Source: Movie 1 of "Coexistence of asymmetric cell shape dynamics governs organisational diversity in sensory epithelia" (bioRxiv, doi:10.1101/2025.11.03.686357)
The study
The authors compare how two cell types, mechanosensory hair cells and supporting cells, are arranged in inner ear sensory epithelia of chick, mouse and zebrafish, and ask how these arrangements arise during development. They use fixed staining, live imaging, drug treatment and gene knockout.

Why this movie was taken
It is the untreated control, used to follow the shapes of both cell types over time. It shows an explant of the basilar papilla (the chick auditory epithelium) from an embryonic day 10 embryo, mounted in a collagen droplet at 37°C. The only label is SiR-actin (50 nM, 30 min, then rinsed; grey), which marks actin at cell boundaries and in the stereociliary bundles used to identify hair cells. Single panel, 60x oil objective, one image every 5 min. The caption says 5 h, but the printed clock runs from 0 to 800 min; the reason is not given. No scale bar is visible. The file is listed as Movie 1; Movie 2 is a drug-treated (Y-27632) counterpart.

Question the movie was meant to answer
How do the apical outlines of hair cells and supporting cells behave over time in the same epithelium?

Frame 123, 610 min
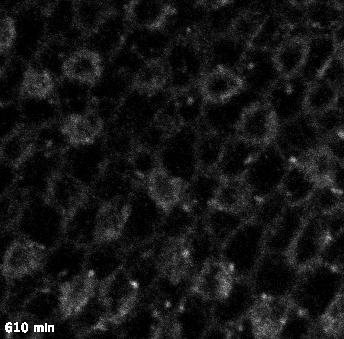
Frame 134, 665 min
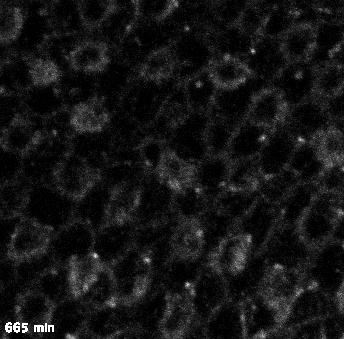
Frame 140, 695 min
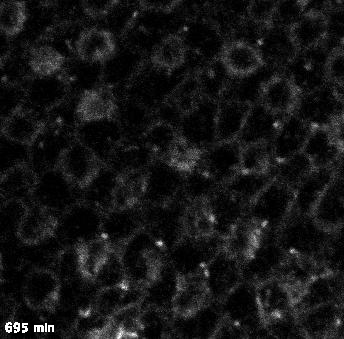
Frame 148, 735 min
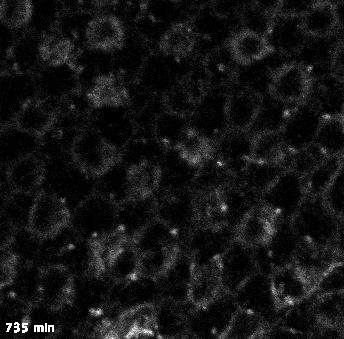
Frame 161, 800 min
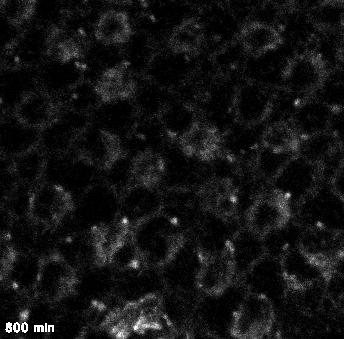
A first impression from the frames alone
Late hair-cell actin forms horseshoes or crescents whose gaps face a similar way, with compact spots at the free ends. Seen: one hair cell has a thick band on one side and a spot at the band's upper end; a neighbour lower in the field becomes a U open toward the top with brighter tips; another forms paired bands with spots near their ends. The earlier notes recorded same-sided spots but not this open-rim geometry. Known: hair cells have planar-polarised bundles and an asymmetric apical surface. Inference: the pattern could show aligned apical actin domains, with spots marking bundle edges or the junction between the bare zone and the bundle. A tilted optical section through domed apices could also open every rim on the same side, and is the main alternative.

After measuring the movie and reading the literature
Late hair-cell actin rings open toward one side
Late in one film, 6 of 15 chick hair cells had clearly open actin rings and 10 of 15 had their weakest side facing roughly the same way, but a tilted optical slice and ordinary cell polarity could not be told apart, and the bright spots mostly lay outside the rings rather than at their tips.

What could not be tested comes first. There is no z-stack or polarity marker, so neither sheet tilt nor bundle orientation was measured. Cause remains open, and all counts come from one untreated movie.

The late frames do contain horseshoe-like hair cells. Of 15 tracked cells, 6 have a clearly open rim, and the weakest side of 10 lies within 45 degrees of a common, roughly upward direction (R=0.57, p~0.008). Others stay nearly closed. In the lower field alone the alignment is weaker (8 cells, p~0.07), and 3 of 15 gap angles were not repeatable between two late halves. The bright walls face lower right (R=0.66), and this survives centre errors of 3 px.

Spots at free ends are not general. At frame 153 five bright spots lie near hair cells, at similar angles (R=0.95), but four sit 23-28 px from the centre, outside rims of 15-18 px, and one is opposite its gap. With fainter spots counted, neither their angle nor their number near hair cells differs from chance.

The bias is not purely late. Bright sides already face the same way at frames 46-65 in 10 cells, while early gaps share no direction; one-sidedness then grows gradually.

A tilted section through raised cell tops is still my leading explanation, at about 45%. The average bright side lies toward the brighter side of the field, including late with tracked hair cells masked out, and Movie 2 shows the same relation in another direction. But two checks went against it: the local brightness slope does not predict each cell's direction (7 of 15 within 60 degrees, p=0.45), and cells do not follow changes in the field slope (r=0.15). Ordinary hair-cell polarity follows at about 40%. Ten cells partly keep individual directions over hours (cosine 0.80 against 0.43 shuffled, p=0.007; 0.02-0.06 without one cell), and the paper's fixed E10 images show one-sided actin with small dark holes. Decline of explant or label takes the remaining 15%. I label the late opening an artefact because the two technical causes together reach about 60%; this is a judgement, not a demonstration.

The source paper does not discuss the pattern, and its live panels stop at 5 h. The nearest paper opened describes a one-sided actin-free crescent in fixed mouse hair cells. Even the biological reading would therefore be mainly a chick example of a known arrangement. A z-stack with a kinocilium or bare-zone marker would decide it.

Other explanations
1. Ordinary planar-polarised hair-cell actin (bundle to one side, actin-poor notch on the other). About 40%. For: 10 cells partly keep their own bright direction from frames 46-65 to 138-161 (mean cosine 0.80 vs 0.43 shuffled, p=0.007); fixed E10 images show F-actin displaced to one side and dark holes mostly at the upper left. Against: without the oppositely facing cell M, p is 0.02-0.06, and hand centring or fixed neighbours could mimic persistence; early gaps have no shared direction (R=0.06); notch alignment fades in Movie 2, which is drug-treated.
2. Decline of the explant or label over 13 h. About 15%. For: mean intensity falls from 34-38 to 19; late rims are ragged. Against: does not give a shared direction by itself.
3. Spots as kinocilium-side, bundle-edge or leaning-tip actin, supporting-cell apical spots, or bound dye. The single label cannot decide. The first reader's 'junction between bare zone and bundle' is untested, and positions outside the rim in 4 of 5 cells speak against rim ends.
4. Noise alone: unlikely for the shared direction (p~0.002-0.008, 15 cells, one movie).

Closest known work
Nearest: PMC13072209 (opened in passages). Mouse cochlear hair cells have a transient crescent-shaped F-actin-free area on the kinocilium side of the cuticular plate, with a fonticulus at its midpoint, overlapping Galphai. Same: one-sided actin-poor crescent in developing hair cells. Different: mouse, fixed, z-stacked, no spots at ends. What would be left as new is only a live chick example and spots at a fixed angle outside the cell, neither established here.
PMC8558554 (opened in passages): review; GNAI/GPSM2 bare zone beside the kinocilium, and chick PCP experiments. No live actin rims.
PMC13739671 (opened in passages): stereocilia formation and bare zone in mouse; cites classical chick work. Not live.
PMC4400594 (abstract only): Cdc42 and hair-cell polarity in mouse.
PMC8303455 (abstract only): 50 nM SiR-actin in chick embryos; technique only.
No search hit described late horseshoe rims in live chick papilla; searches covered open titles and abstracts only.

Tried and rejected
The automatic annulus fit hit its search limits and was discarded. Polarity appearing only late: rejected for the bright side, which is present at frames 46-65. Spots marking hair cells in general: not supported. Spots at rim ends as a rule: not supported, D's is 170 deg from its gap. Tilt as a per-cell predictor: local slope failed (p=0.45) and the time correlation was r=0.15; the local slope estimate has no positive case, so this null is weak. Spot onset as a focus front: unresolved, because early counts pick up bundle texture. Movie 2 notch detection finds visible early crescents (R=0.70) but picks small indentations later.

